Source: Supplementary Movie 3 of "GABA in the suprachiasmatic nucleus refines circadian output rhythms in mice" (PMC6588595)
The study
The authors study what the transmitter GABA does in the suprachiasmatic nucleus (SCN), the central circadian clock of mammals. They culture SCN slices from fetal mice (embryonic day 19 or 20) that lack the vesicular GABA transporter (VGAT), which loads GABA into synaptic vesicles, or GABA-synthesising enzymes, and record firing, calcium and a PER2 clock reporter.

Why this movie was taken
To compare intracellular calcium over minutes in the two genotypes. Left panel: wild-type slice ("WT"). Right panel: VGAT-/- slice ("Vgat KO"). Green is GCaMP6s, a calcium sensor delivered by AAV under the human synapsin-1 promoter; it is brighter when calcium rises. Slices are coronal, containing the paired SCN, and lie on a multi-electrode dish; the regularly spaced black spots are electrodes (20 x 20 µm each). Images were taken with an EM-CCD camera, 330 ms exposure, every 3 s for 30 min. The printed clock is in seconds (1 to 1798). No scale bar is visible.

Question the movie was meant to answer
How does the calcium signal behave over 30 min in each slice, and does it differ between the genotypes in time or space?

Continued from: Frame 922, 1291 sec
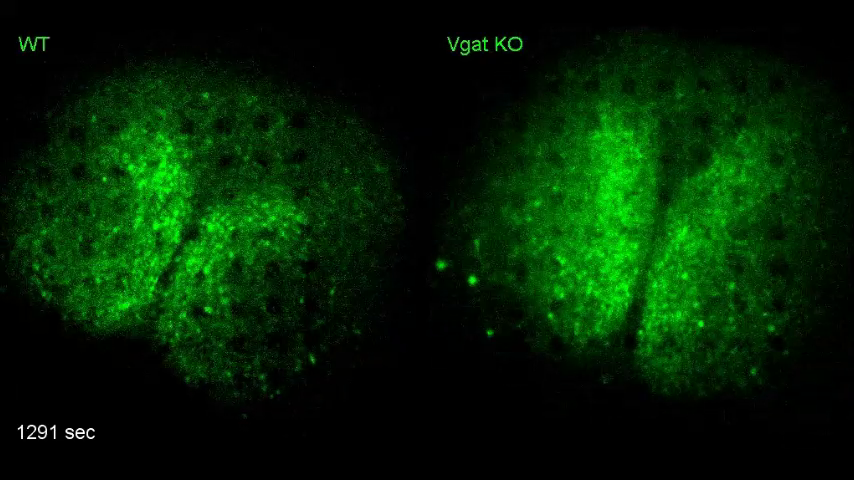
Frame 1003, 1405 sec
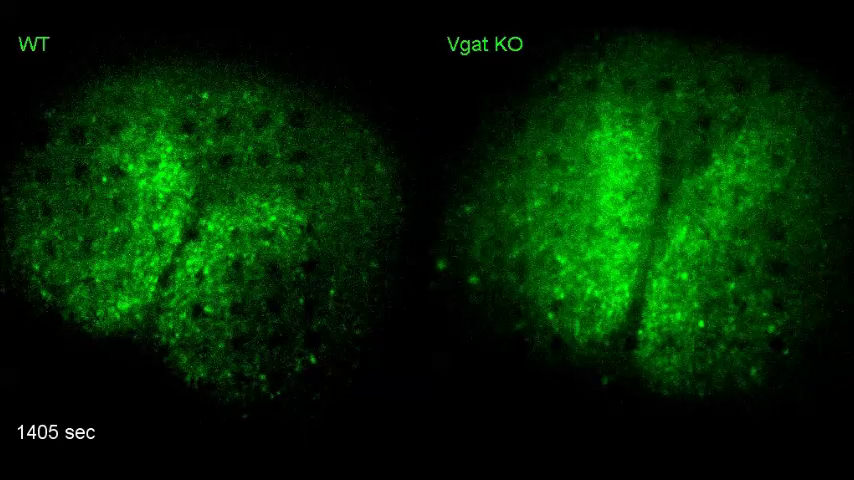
The VGAT-/- network sits out its quiet phase. The outlying cells dim by 1306 s, soon after the burst, and stay low through 1384 s. Dorsal and lateral calcium starts nearly a tenth below its pre-burst level and regains it over the next 100 s or so, with the nuclei following a similar but shallower course. At 1405 s, 132 s after the last peak and close to the shortest interval seen, calcium outside the nuclei is no higher than expected from this slow recovery, although an outlying cell or two may be slightly brighter. Background firing has probably returned, but there is no clear early recruitment yet.

In wild type, tissue dorsal and lateral to one SCN brightens by about half at 1324 and 1363 s, and less at 1315, 1342, 1384 to 1396 and 1405 s, with neurite-like streaks laterally in the broader pulses. Extra-SCN neurons probably keep generating these small population events without runaway recruitment, while the nuclei keep their mosaic.

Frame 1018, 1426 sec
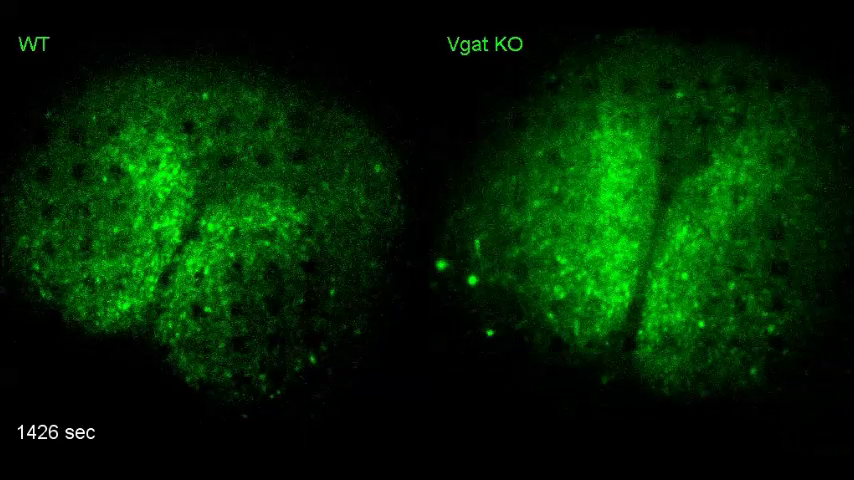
The VGAT-/- network surges again at 1411 s. At 1405 s it was still at its recovered baseline; by 1408 s calcium outside the nuclei is about half again higher, dorsal tissue most of all, with modest rises at the edge and in outlying cells. Dorsal tissue and the familiar edge then saturate within 3 s. The visible build-up is therefore short, about 3 s, before recurrent excitation becomes explosive. Both nuclei are again darker than the tissue around them.

Most calcium has fallen by 1417 s, but edge cells, a dorsal cell and processes remain bright; a few outlying cells persist to 1426 s. Dorsal and lateral tissue ends below its 1405 s level, again fitting post-burst suppression.

The last two intervals, 135 and 138 s, nearly match, so I probably gave chance too much weight: recovery may pace these bursts, though earlier gaps varied.

Wild-type extra-SCN tissue dims by 1411 s and brightens modestly at 1426 s, without visible nuclear recruitment.

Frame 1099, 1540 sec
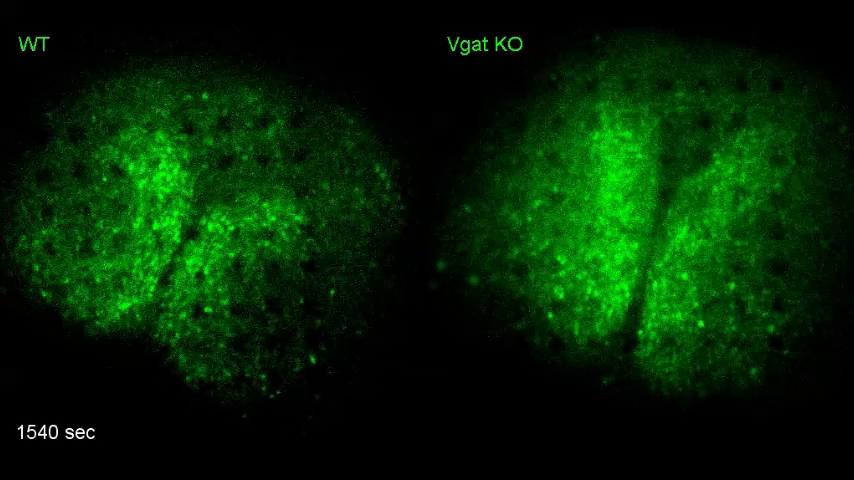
The VGAT-/- network recovers from its burst and may be approaching another. Its outlying cells fall sharply by 1441 s, fade further by 1462 s and stay low to 1540 s, and no surge appears at the moments sampled. Dorsal and lateral calcium, low after the burst, is back near its pre-burst level by 1540 s, 129 s after the last peak. Background firing is probably recovering as post-burst suppression lifts. If recovery paces the bursts as the last two intervals suggest, the next should come within about 10 s; a long delay would favour chance.

Wild-type tissue dorsal and lateral to one SCN brightens broadly by about half at 1471 and again at 1483 s, then less at 1513 and 1534 s, with each pulse brief. The pulses engage a wide area yet never approach a knockout-style surge, consistent with vesicular GABA limiting recruitment. A few lateral-edge cells brighten separately at 1540 s, suggesting local firing. The nuclei keep their mosaic.

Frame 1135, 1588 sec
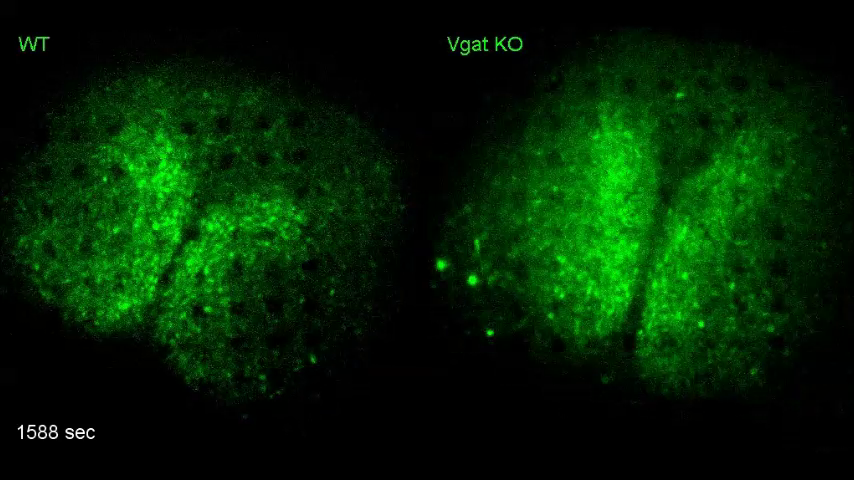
The VGAT-/- network surges again at 1573 to 1576 s, about 162 s after its last peak and well past the roughly 10 s window I predicted from 1540 s. A weak attempt comes on time: at 1543 s calcium outside the nuclei rises by about a quarter, then falls back by 1546 s. Dorsal and lateral tissue then stays at its recovered baseline through 1564 s without igniting, and the outlying cells remain dim. Recovery probably sets when a burst becomes possible, while chance recruitment within the excitable network sets when it starts.

Dorsal tissue and the familiar edge again dominate, with both nuclei darker and processes lit below the ventricle. By 1582 s most calcium has fallen; edge cells and one dorsal cell stay bright, a few to 1588 s, while surrounding tissue drops below its pre-burst level, again fitting suppression.

Wild-type dorsal and lateral tissue brightens diffusely at 1564 s, having been dim at 1555 s, is dim again by 1573 s and brightens at 1576 s. Such activity ends within seconds, again without visible nuclear recruitment.

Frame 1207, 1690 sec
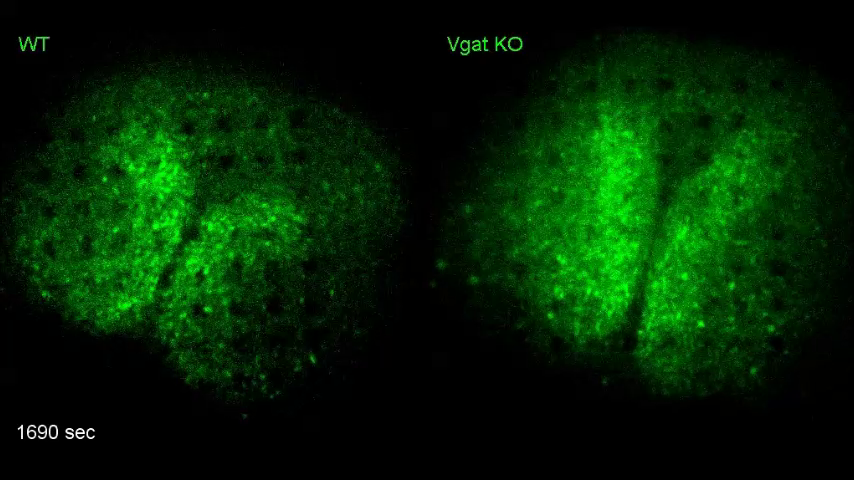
The VGAT-/- network is back in its quiet phase, with no surge or partial rise at the sampled moments up to 1690 s, about 117 s after the last peak. All captured intervals have been longer than this, so the silence fits slow recovery without testing it. Dorsal and lateral calcium, low after the burst, is modestly higher by 1690 s, probably because background firing is returning; the same recovery was complete by 1540 s, over 30 s before a surge, so it does not mean ignition is imminent.

The two brightest outlying cells do not recover identically: both fall sharply by 1606 s, but one stays brighter then and reaches a low level only by about 1624 to 1630 s. This suggests that clearance or residual firing differs between cells after the shared burst ends.

Wild-type dorsal and lateral tissue brightens by nearly half at 1645 s and less at 1618, 1627 and 1672 to 1678 s, fading by 1690 s. These are further modest extra-SCN pulses, while the nuclei keep their mosaic.

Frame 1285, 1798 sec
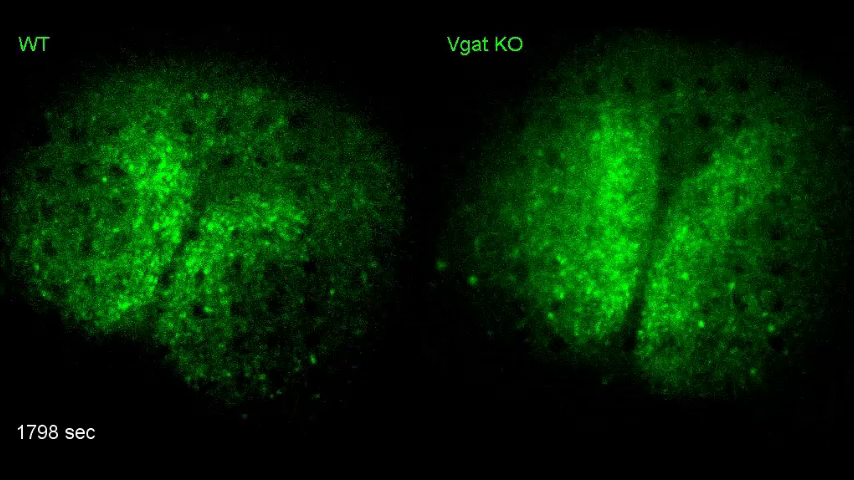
The VGAT-/- network makes a stalled start, then surges once more. At 1693 s, 120 s after the last peak, calcium outside the nuclei doubles, with a weaker echo at 1702 s, and then falls back. It is quiet at 1744 s, and the full surge spans 1762 to 1765 s, 189 s after the previous one. Dorsal tissue and the familiar edge saturate while both nuclei stay darker, so the same excitable extra-SCN circuit has dominated throughout the recording. By 1783 s only outlying cells and a process glow strongly; they have mostly faded by 1798 s. The last three intervals lengthen (138, 162, 189 s), so the near-regular pacing I favoured at 1411 s did not hold. Slow recovery with variable ignition still fits best.

In wild type, one far-lateral cell brightens briefly at 1708 s, and dorsal and lateral tissue pulses at 1693, 1732, 1756, 1774 and 1798 s without visible nuclear recruitment.

Over 30 min, wild-type extra-SCN tissue pulses often but modestly, while the knockout bursts every 2 to 5 min. Vesicular GABA probably curbs this recruitment, but VGAT also loads glycine (PMC3023674), and one slice per genotype cannot prove the cause.

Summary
SCN neurons combine cell-autonomous clocks with synaptic coupling; spikes admit calcium, which GCaMP6s reports. In wild type, the nuclei kept a stable mosaic of somata for 30 min. Tissue around them, most strongly dorsal and lateral to one nucleus, pulsed often and briefly, by a fifth to a half or so (for example 112, 394, 661, 1186, 1273 and 1483 s), without visibly recruiting the nuclei.

The VGAT-/- slice alternated between quiet and surges around both nuclei. Ten full surges peaked at 139, 322, 535, 673, 871, 1138, 1273, 1411, 1573 and 1762 s, 135 to 267 s apart. Outlying cells bright at 1 s and dim by 25 s look like the aftermath of an eleventh, shortly before recording began. Smaller, stalled rises of the same tissue preceded most surges (118, 298, 514, 790, 862, 1039, 1060, 1093, 1123, 1543 and 1693 s). None was sampled within about 115 s after a surge.

Surges reached saturation within 3 to 6 s and mostly fell within 10 s. Recurrent excitation, insufficiently checked without vesicular GABA, probably drives them. A refractory period of roughly two minutes plus variable ignition probably sets their timing.

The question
The movie answers this clearly for these two slices, and only partly for the genotypes. Knockout calcium is episodic and synchronous, with bursts roughly every 2 to 5 min. Wild-type calcium is also synchronous outside the nuclei, but its pulses are small, brief and frequent; a companion recording at about ten frames per second shows them roughly every 4 s, so this movie undersamples them. The sequences at 133 to 148, 1135 to 1144 and 1405 to 1417 s show the surges best. Between surges the knockout keeps its spatial pattern, with a slow decline over 30 min that may be bleaching or incomplete recovery, so its brighter baseline is not itself evidence of a difference. Spatially, surges dominate dorsal and lateral tissue, and both PER2::LUC-defined nuclei are darker ovals within them. Scattered light could explain much of the nuclear rise. One slice each cannot establish causation, and VGAT also loads glycine (PMC3023674).

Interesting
1. Full surges often grow from, or follow, stalled rises of the same tissue, yet no rise was sampled within about 115 s of a surge. The circuit probably recovers first, then ignites by chance. Confidence is moderate, since 3 s sampling misses short events. Stimulation at different delays after a burst would test this refractoriness.

2. After each surge, tissue outside the nuclei dips by about a tenth, and the nuclei by about 3 to 5%, then recovers over one to two minutes. The nuclear dip exceeds what scattered light should carry inward, so bursts around the SCN may suppress SCN firing itself. Confidence is low to moderate; a camera after-effect or bleaching could contribute. Electrode firing rates inside the nuclei, and blocking calcium-activated potassium channels, would test it.

3. Wild-type pulses and knockout surges occupy the same extra-SCN territory and spare the nuclei. One circuit may drive both, with GABA ending each pulse early; in hippocampal cultures, blocking GABA-A receptors produces large synchronous calcium pulses (PMC12347522). Confidence is moderate for the location and low for the mechanism. GABA-A and glutamate receptor antagonists in wild-type slices, and surgically isolated knockout SCN, would test this.

